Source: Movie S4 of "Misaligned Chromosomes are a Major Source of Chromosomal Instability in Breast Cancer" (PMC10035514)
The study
The authors examine mitosis in human breast tumour samples, patient-derived organoids and cultured breast cell lines, asking how chromosomes are segregated and what happens to the daughter cells.

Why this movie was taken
It is one of a set of example divisions filmed in living cultured breast cancer cells. The figure legend says T47D; the main text, citing the same panel, says Cal51, so the line is not fully certain. No drug treatment is mentioned for it. The cells carry endogenously tagged histone H2B-mScarlet (DNA/chromosomes) and EGFP-alpha-tubulin (microtubules). Widefield-type inverted microscope, 40x, 37 °C. Three panels show the same field; judging from the colours, left is H2B in grey, middle is tubulin in grey, right is the merge (H2B red, tubulin green). Images were taken every 2 or 5 min; which applies here is not stated. No clock or scale bar is visible in the frames supplied. Many file frames are repeats (about 151 distinct of 591).

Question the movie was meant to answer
How do the chromosomes and microtubules behave as this cell divides, and is the DNA distributed normally to the daughter cells?

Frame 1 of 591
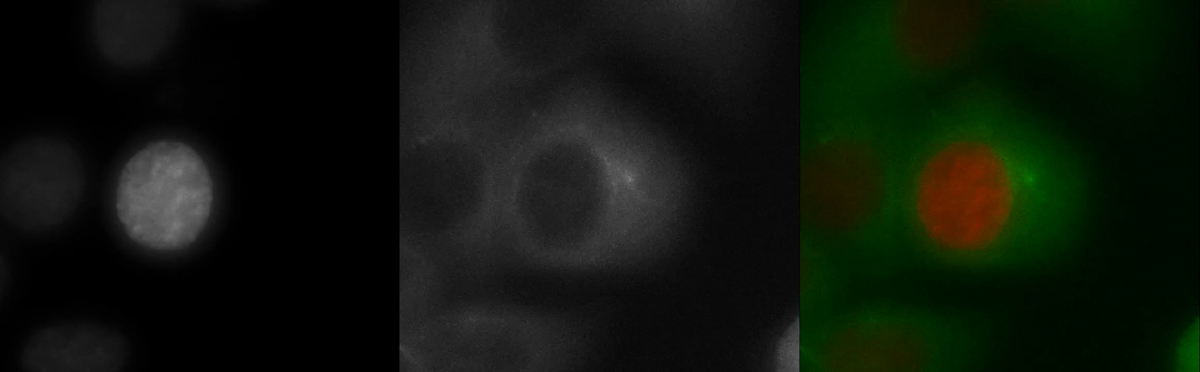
The cell at the centre is a breast cancer cell still in interphase, with its genome enclosed in one intact nucleus. H2B-mScarlet is built into nucleosomes and so reports where the DNA is and how tightly it is packed. Here it fills a smooth oval with mottled texture and no separate threads, so the chromosomes have not visibly condensed. EGFP-alpha-tubulin is kept out of the nucleus, which indicates that the envelope is still a barrier, and it spreads through the cytoplasm as a haze of microtubules and probably free tubulin. It concentrates at a bright point beside the nucleus, most likely the centrosome; whether that is one centrosome or an unseparated pair cannot be resolved.

In a normal division, the duplicated centrosomes separate and the envelope breaks down. Microtubules then form a bipolar spindle and attach sister kinetochores to opposite poles, and the spindle checkpoint delays anaphase until they are attached. It does not reliably detect a kinetochore bound to both poles, which can leave a chromosome lagging and later enclosed in a micronucleus.

The movie tests whether this cell shares its DNA cleanly. It starts with no micronucleus visible in this focal plane. Its nucleus carries more H2B signal than its neighbours', perhaps from higher expression, DNA content or better focus, so G2 cannot be assigned from brightness alone.

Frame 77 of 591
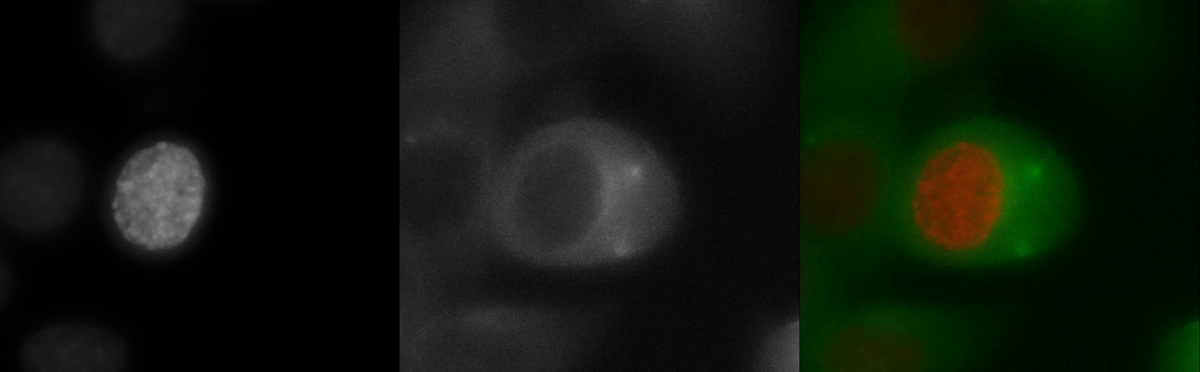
The cell has entered prophase: it is building two spindle poles and packing its chromosomes while the nucleus is still closed. The single tubulin focus broadens, resolves into two by frame 52, and the two asters then move apart quickly, so the first focus was most likely an unseparated centrosome pair and the cell probably already in G2. In other human cells, Nek2 loosens the linker between centrosomes and the kinesin Eg5 slides their antiparallel microtubules apart; neither is labelled here.

H2B-mScarlet shifts from a soft mottle to coarse granules, many along the nuclear rim, as expected when condensin compacts chromatin attached to the envelope. The nucleus still excludes tubulin, so breakdown has not happened. The cell also loses its angular outline and rounds up, probably through weakened adhesion and rising cortical tension.

Both asters still lie on the same side of the nucleus. If the envelope opens now, spindle bipolarity must be completed afterwards, a situation that can favour faulty kinetochore attachments, though none can be seen yet.

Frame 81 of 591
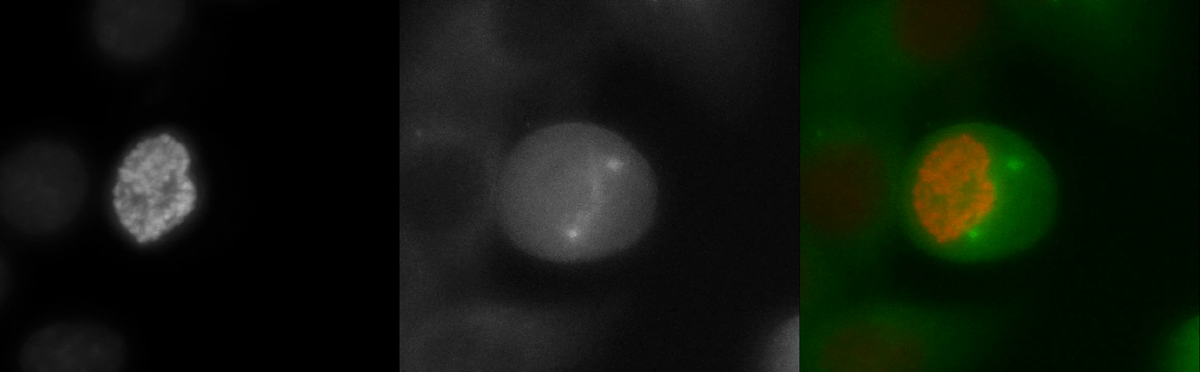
The nuclear envelope has opened and the cell has passed into prometaphase. EGFP-tubulin, excluded from the nucleus until now, fills that region almost evenly, so the barrier to soluble tubulin was lost within about one or two imaging intervals. In other human cells, Cdk1 and Plk1 drive this by dismantling nuclear pores and lamina, while dynein helps tear the envelope. H2B-mScarlet shows denser clumps and an irregular outline, notched on the side facing the asters, probably where microtubules push or pull on chromatin no longer held by a nuclear rim.

Both asters have drawn closer to the chromosomes, but the distance between them has hardly grown. A band of microtubules now joins them along one face of the chromatin, an early, lopsided spindle. The cell has therefore opened its nucleus with its poles still on one side, as the last note anticipated. Early syntelic or merotelic attachments are plausible here, but kinetochores are unlabelled and most such errors are normally corrected before anaphase.

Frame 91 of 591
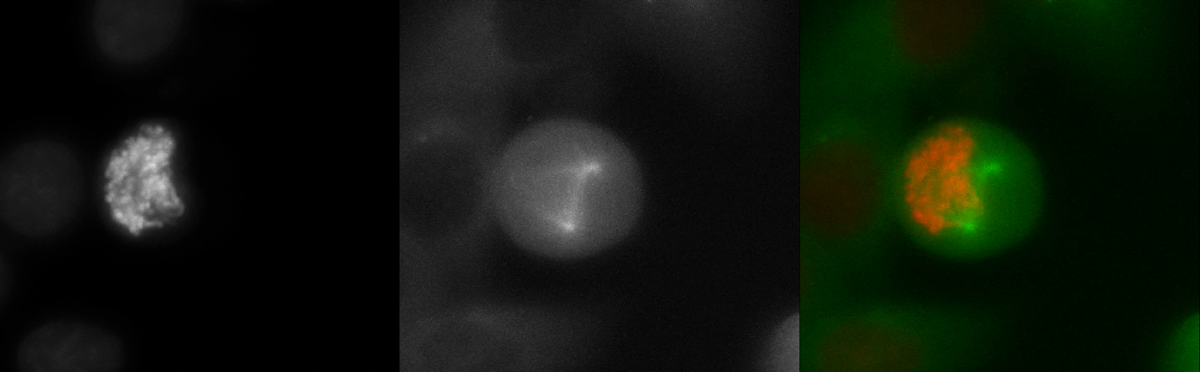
The chromosomes are now engaging the young spindle, and within about one imaging interval the cell moves further into prometaphase. H2B-mScarlet resolves into brighter, coarser rods, so condensation continues. The shallow notch has become a deep hollow, and the chromosomes form a crescent around one side of the spindle. In other human cells, chromosomes often form such a ring or arc, as microtubules and chromokinesins push arms outward while kinetochores bind the spindle's sides. Loose ends reach toward the lower pole, possibly through dynein hauling kinetochores poleward.

EGFP-tubulin now forms a straighter, brighter band between the poles, so microtubules there are probably being bundled. The poles sit closer together than before and nearer the chromatin. Inward forces may briefly outweigh Eg5's outward push, although tilting of the spindle would also shorten it in this view.

The spindle is bipolar but still lopsided, with no metaphase plate, so the chromosomes must still be drawn around and between the poles.

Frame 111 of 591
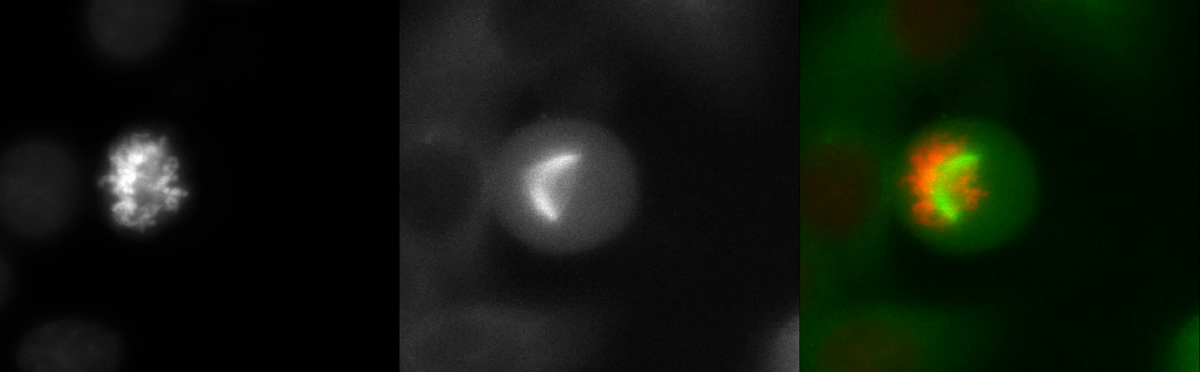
The cell is converting its sparse early spindle into dense bundles that capture the chromosomes, but it is building them along a bend. EGFP-tubulin first forms two thick wedges, one per pole, which converge inside the chromatin, and then brightens into one continuous arc bulging toward the original chromosome mass. These are probably kinetochore fibres plus overlapping interpolar microtubules; in other human cells, RanGTP around chromatin and augmin branching drive such growth. The poles have barely separated, so microtubules appear to be reaching toward off-axis chromosomes rather than pushing the poles around them.

The chromosomes respond: H2B-mScarlet loses its deep hollow and becomes a ragged rosette with a dimmer core, and some chromosomes now lie on the spindle's formerly empty side. They are probably encircling the spindle before biorienting.

No metaphase plate exists yet. The bent geometry could let a kinetochore face both poles, but merotely cannot be seen here, and tilting may exaggerate the curve.

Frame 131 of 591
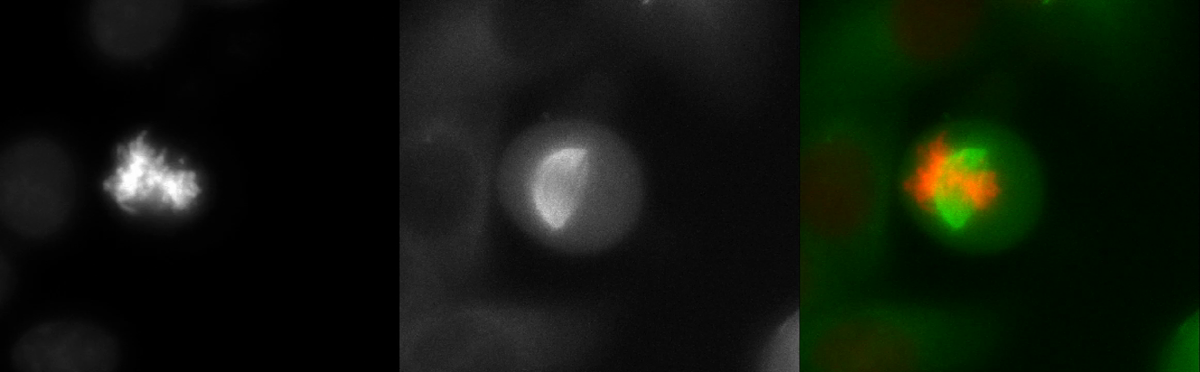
The cell is now gathering its chromosomes toward the spindle's equator, and the bent arc of microtubules is filling out into a true spindle. H2B-mScarlet first clears from around the lower pole, leaving the rosette wedge-shaped. Then, within about one imaging interval, the chromosomes draw into a thick, uneven bar lying across the pole-to-pole axis and extending beyond both sides of the spindle. This is congression: in other human cells, CENP-E carries chromosomes along microtubules toward the equator, while chromokinesins push arms off the poles and kinetochores biorient.

EGFP-tubulin spreads from the narrow arc into a broad half-moon tapering to two poles, which have moved slightly apart. Microtubules have probably grown across the sparse side as chromosomes there were captured, although spindle rotation could contribute.

Alignment is incomplete. A tuft of chromosomes still projects from the original side, and a small, separate H2B spot lies near the upper pole, perhaps an uncongressed chromosome, an arm tip or a fragment. An unattached kinetochore there should keep the checkpoint active.

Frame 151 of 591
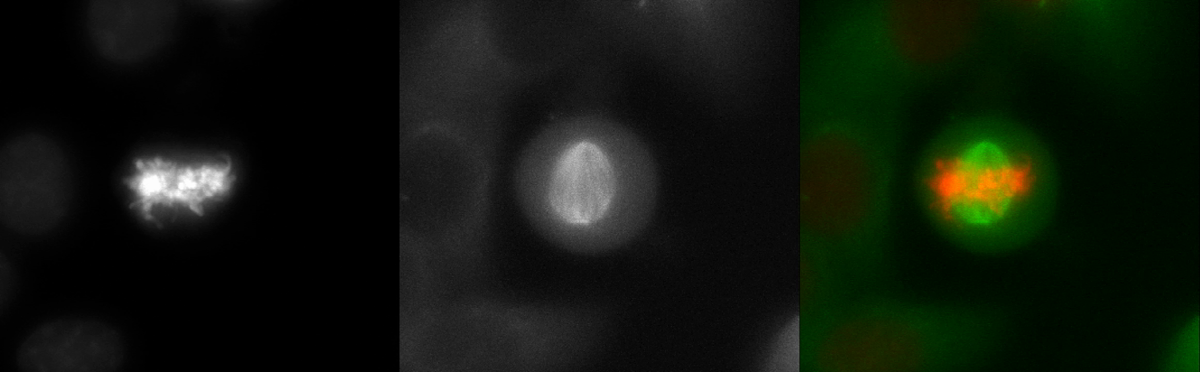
The cell has corrected its lopsided spindle and is reaching late prometaphase, close to metaphase. Within one imaging interval, EGFP-tubulin changes from a half-moon to a symmetric spindle with poles on opposite sides of the chromosomes. By the next, the spindle is broader, with distinct fibres, and lies nearer the cell's centre. Microtubules have probably filled the sparse side as kinetochores there were captured. In other human cells, cortical dynein, held by NuMA and LGN, pulls on astral microtubules to centre the spindle, though rotation could contribute to this view.

The chromosomes follow: the H2B-mScarlet tuft joins a thick equatorial bar bristling with arms, which then tightens into a flatter plate as biorientation probably balances the forces across it. The separate spot is no longer distinct, so it may have joined the plate or left focus.

Loose arms still project, and the plate remains uneven and overhangs the spindle. Sister chromatids have not separated, so there is time for error correction, but any merotelic attachments left from the bent stage would be invisible here.

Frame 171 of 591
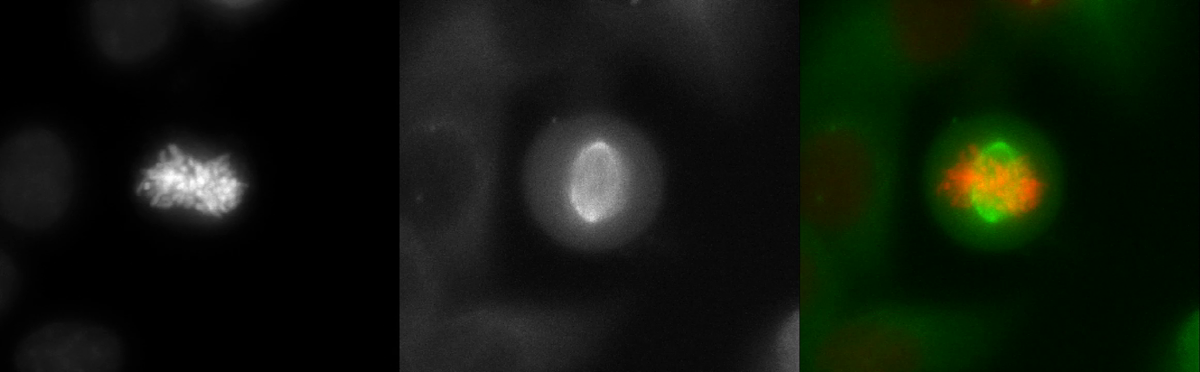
The cell is close to metaphase with its sister chromatids still together, and its plate has not kept tightening. H2B-mScarlet shows the longest loose arms drawn in first. One imaging interval later, the plate is broader and looser, with individual rods easier to distinguish. Chromosomes are probably still oscillating as kinetochore microtubules grow and shrink, although a focus change or spindle tilt could also expose more rods.

EGFP-tubulin forms a slimmer spindle with bright margins and well-focused poles, but the pole-to-pole distance has hardly changed. With no gap between two chromatid sets either, anaphase is not evident. The spindle and plate tilt slightly together and shift within the round cell, perhaps through uneven cortical dynein pulling on astral microtubules.

The flatter plate in the last note was therefore not a settled metaphase state. Only nine imaging intervals have passed since the envelope opened, so this is not evidence of a delay: in the study's normal-division example, chromosomes are still unaligned on a bent spindle at about this point, if both were sampled alike. The checkpoint would normally be active here and Aurora B could be destabilising faulty attachments, but neither is reported.

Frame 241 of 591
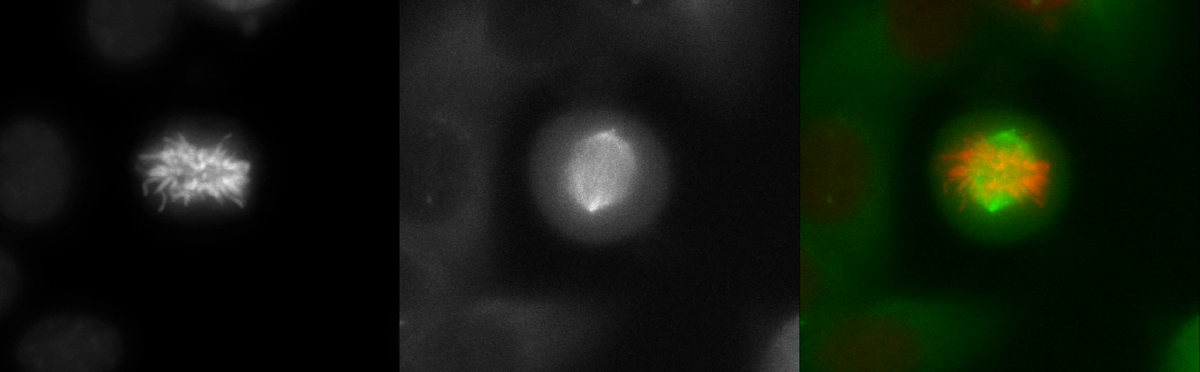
The cell completes a metaphase plate but stays there, with no sign of anaphase. H2B-mScarlet pieces that briefly lie off the plate, on both polar sides, rejoin it or leave focus; the plate then tightens into its most compact, brightest bar yet. EGFP-tubulin shows a broader spindle with fibres running from each pole to the chromosomes, consistent with most kinetochores being bioriented.

The plate then loosens gradually, and abruptly in the latest frame: long, thin arms splay outward around a dimmer core. The spindle leans, appears about a tenth shorter than when the plate was tightest, and has one pole sharper than the other, so it has probably tilted, exposing the plate partly face-on. In other cells, microtubules pass through the plate's centre while chromokinesins push arms outward. Sister arms coming apart, either as anaphase begins or as cohesion weakens, could also give thinner threads, but no two sets move poleward.

The loosening does not by itself show a checkpoint delay. Sixteen imaging intervals have passed since the envelope opened, and the study's normal-division example needed about 24 to separate its sisters, assuming equal sampling. No chromosome is clearly stranded at a pole, and merotely remains invisible.

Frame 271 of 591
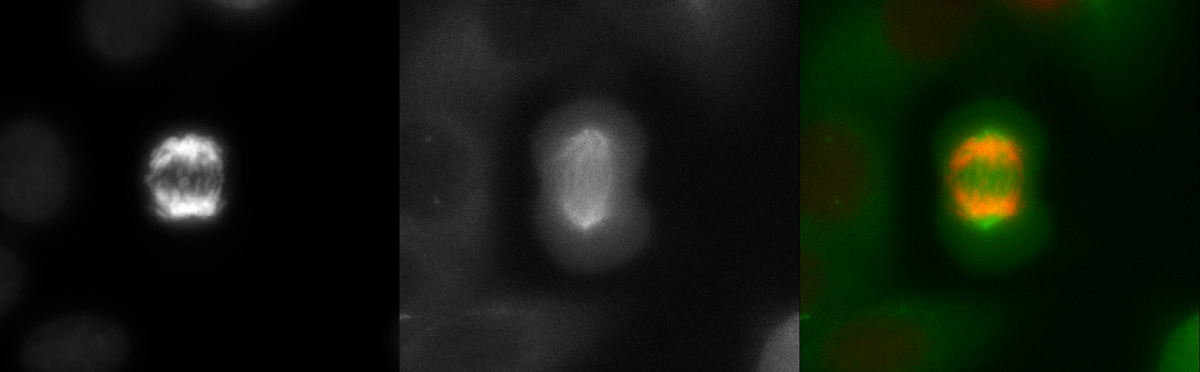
The cell has entered anaphase: its sister chromatids have separated and are moving to opposite poles. The splayed arms of the last note first draw back into a compact plate, which argues against cohesion failing then. The chromosomes next spread along the spindle axis into a thick, rounded mass while the spindle lengthens by about a tenth. Tilt would have shortened it, so sisters were probably already parting. One interval later there are two H2B-mScarlet sets close to the poles. In other human cells, checkpoint silencing lets APC/C-Cdc20 destroy securin and cyclin B, freeing separase to cut cohesin.

EGFP-tubulin shows the spindle about a fifth longer than at the last compact plate, which accounts for roughly a third of the distance between the sets. Chromosome-to-pole movement (anaphase A) therefore contributes most, with spindle elongation (anaphase B) alongside. The cell lengthens and its equator indents, probably as RhoA-driven actomyosin begins the cleavage furrow.

Separation is not yet clean. Several H2B strands and a small central spot remain between the sets. They could be trailing long arms, bridges, or a lagging chromosome from a merotelic attachment; whether they clear before the furrow closes will help distinguish these.

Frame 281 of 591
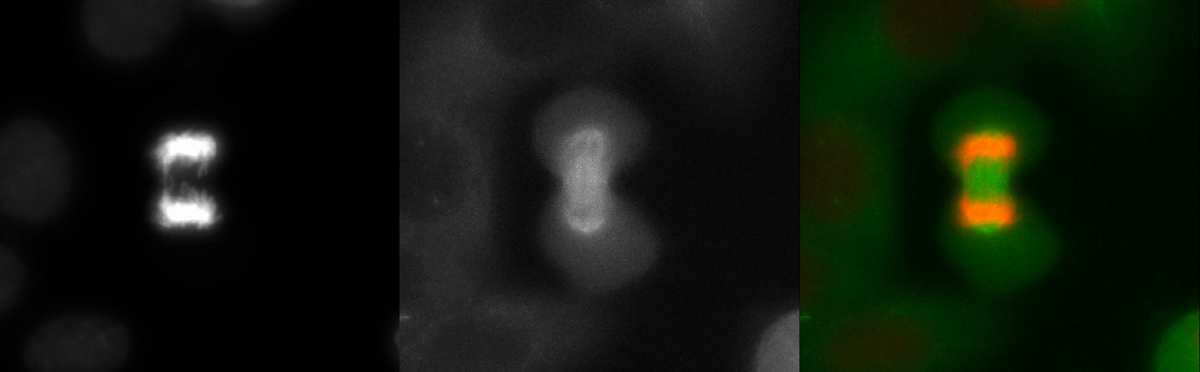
The cell has moved into late anaphase and is dividing its cytoplasm while the last chromosome arms are still clearing. Each H2B-mScarlet set shortens into a narrow, dense plate, and most of the strands between them draw in, so many were probably just trailing arms. The distance between the poles hardly changes and the sets move only slightly farther apart, so most of the clearing comes from arms following their kinetochores and chromatin compacting.

The furrow deepens sharply from both sides, and EGFP-tubulin fills the gap between the sets as a dense column. This is probably the central spindle; in other human cells, PRC1 bundles it and centralspindlin there helps direct RhoA to the equator.

Segregation is still not fully clean. The small spot keeps pace with the lower set, favouring a trailing arm over a stalled chromosome. A faint H2B loop along one edge still spans the gap: possibly a chromatin bridge, or merely overlapping arm tips. The closing furrow will test it.

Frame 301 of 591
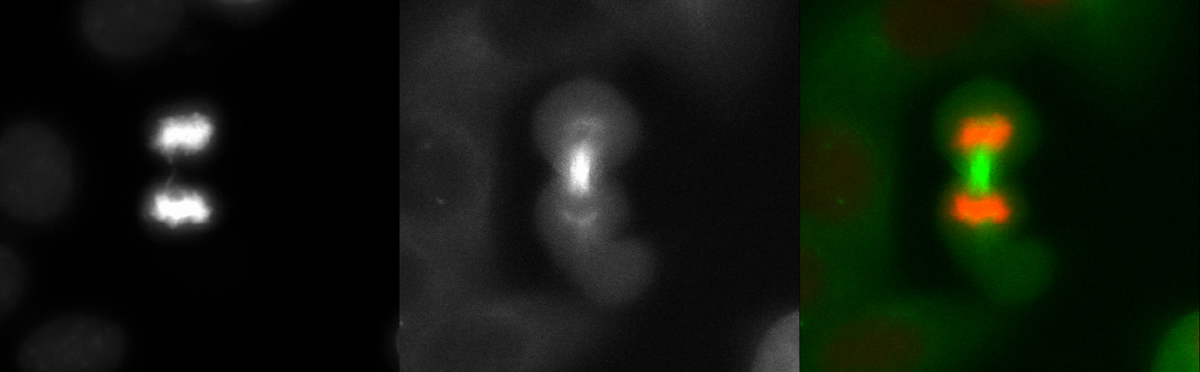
The cell is completing its furrow around a chromatin link that has not resolved. As most remaining H2B-mScarlet arms draw in, the faint loop at the edge of the gap becomes a single thread between the sets, of fairly even brightness. The sets then move farther apart, and the thread kinks inward and dims most at the kink, probably stretched by spindle elongation and pushed by the furrow. A chromatin bridge would explain this well, although two long sister arms still touching at their tips would look similar. A bridge could come from a dicentric chromosome, sister DNA still entangled or incompletely replicated, or a stretched merotelic chromosome. The small spot stays with the lower set and sinks into it, so it was probably a trailing arm.

EGFP-tubulin condenses from a broad column into a short, bright bar as the furrow gathers central-spindle microtubules into an early midbody; polar signal fades. The lower daughter pushes out a large lobe, probably because its cortex yielded to contractile pressure; in other cells, polar blebs relieve such imbalance.

The link could still break, resolve or delay abscission.

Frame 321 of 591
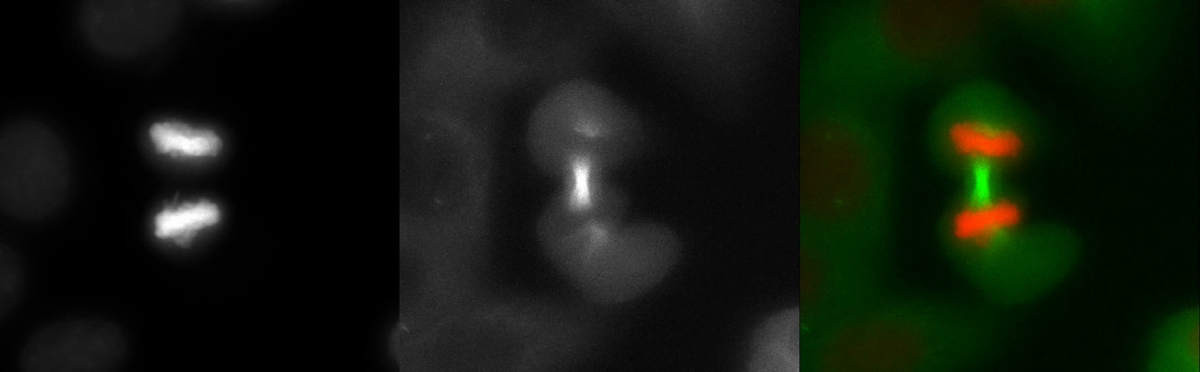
The chromatin link between the daughters has parted, at least as far as H2B-mScarlet can show. The kinked thread first becomes two stubs pointing at each other across a gap, although the sets move no farther apart in that interval; then the upper stub is drawn into its set and the lower one shortens. A stretched bridge could have been resolved by topoisomerase II or broken, or two long sister arms may simply have lost tip contact. In other human mammary cells, only about 40% of anaphase bridges are estimated to break before telophase (PMC4718638), so early parting is possible but does not identify the link. A histone-free ultrafine strand could still connect the sets undetected.

EGFP-tubulin narrows into a slim bar with flared ends, as the furrow squeezes central-spindle microtubules into a maturing midbody. The sets end only slightly farther apart, so elongation is nearly finished. They tilt toward each other on one side, and the upper set's brief broadening is probably rotation exposing its face. Each daughter now shows a small aster on the polar side of its chromosomes, presumably at its old spindle pole. The lower daughter's lobe has grown and broadened, probably as cytoplasm flowed into it. No separate chromosome or micronucleus is visible, but nuclear reassembly remains the test.

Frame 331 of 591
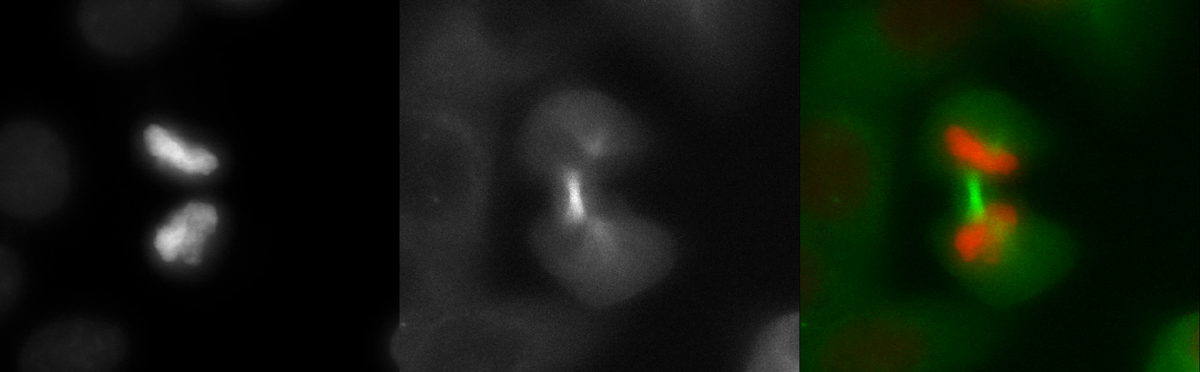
Both daughters are entering telophase, and within one imaging interval their chromosome sets have turned and begun to lose their mitotic form. The H2B-mScarlet outlines are smoother, and the remaining stub has been drawn in or has left focus, so no histone-bearing link is visible. The lower set changes most, opening from a dense bar into a broader, dimmer, lobed mass whose faint middle overlies the aster. It is probably turning partly face-on and curving around its pole; early decondensation may add to this, but a view change alone could dim it.

The sets now tilt strongly toward each other on one side. EGFP-tubulin shows the midbody bar slimmer and leaning, so the daughters are probably pivoting around it as cortical tension relaxes unevenly. The lower daughter's lobe has merged into a rounder body, and its aster sends out longer rays, as interphase microtubules begin to regrow.

No separate chromatin is visible. The lower set's lobes could still enclose into an uneven nucleus, and tubulin exclusion does not yet show a closed envelope.

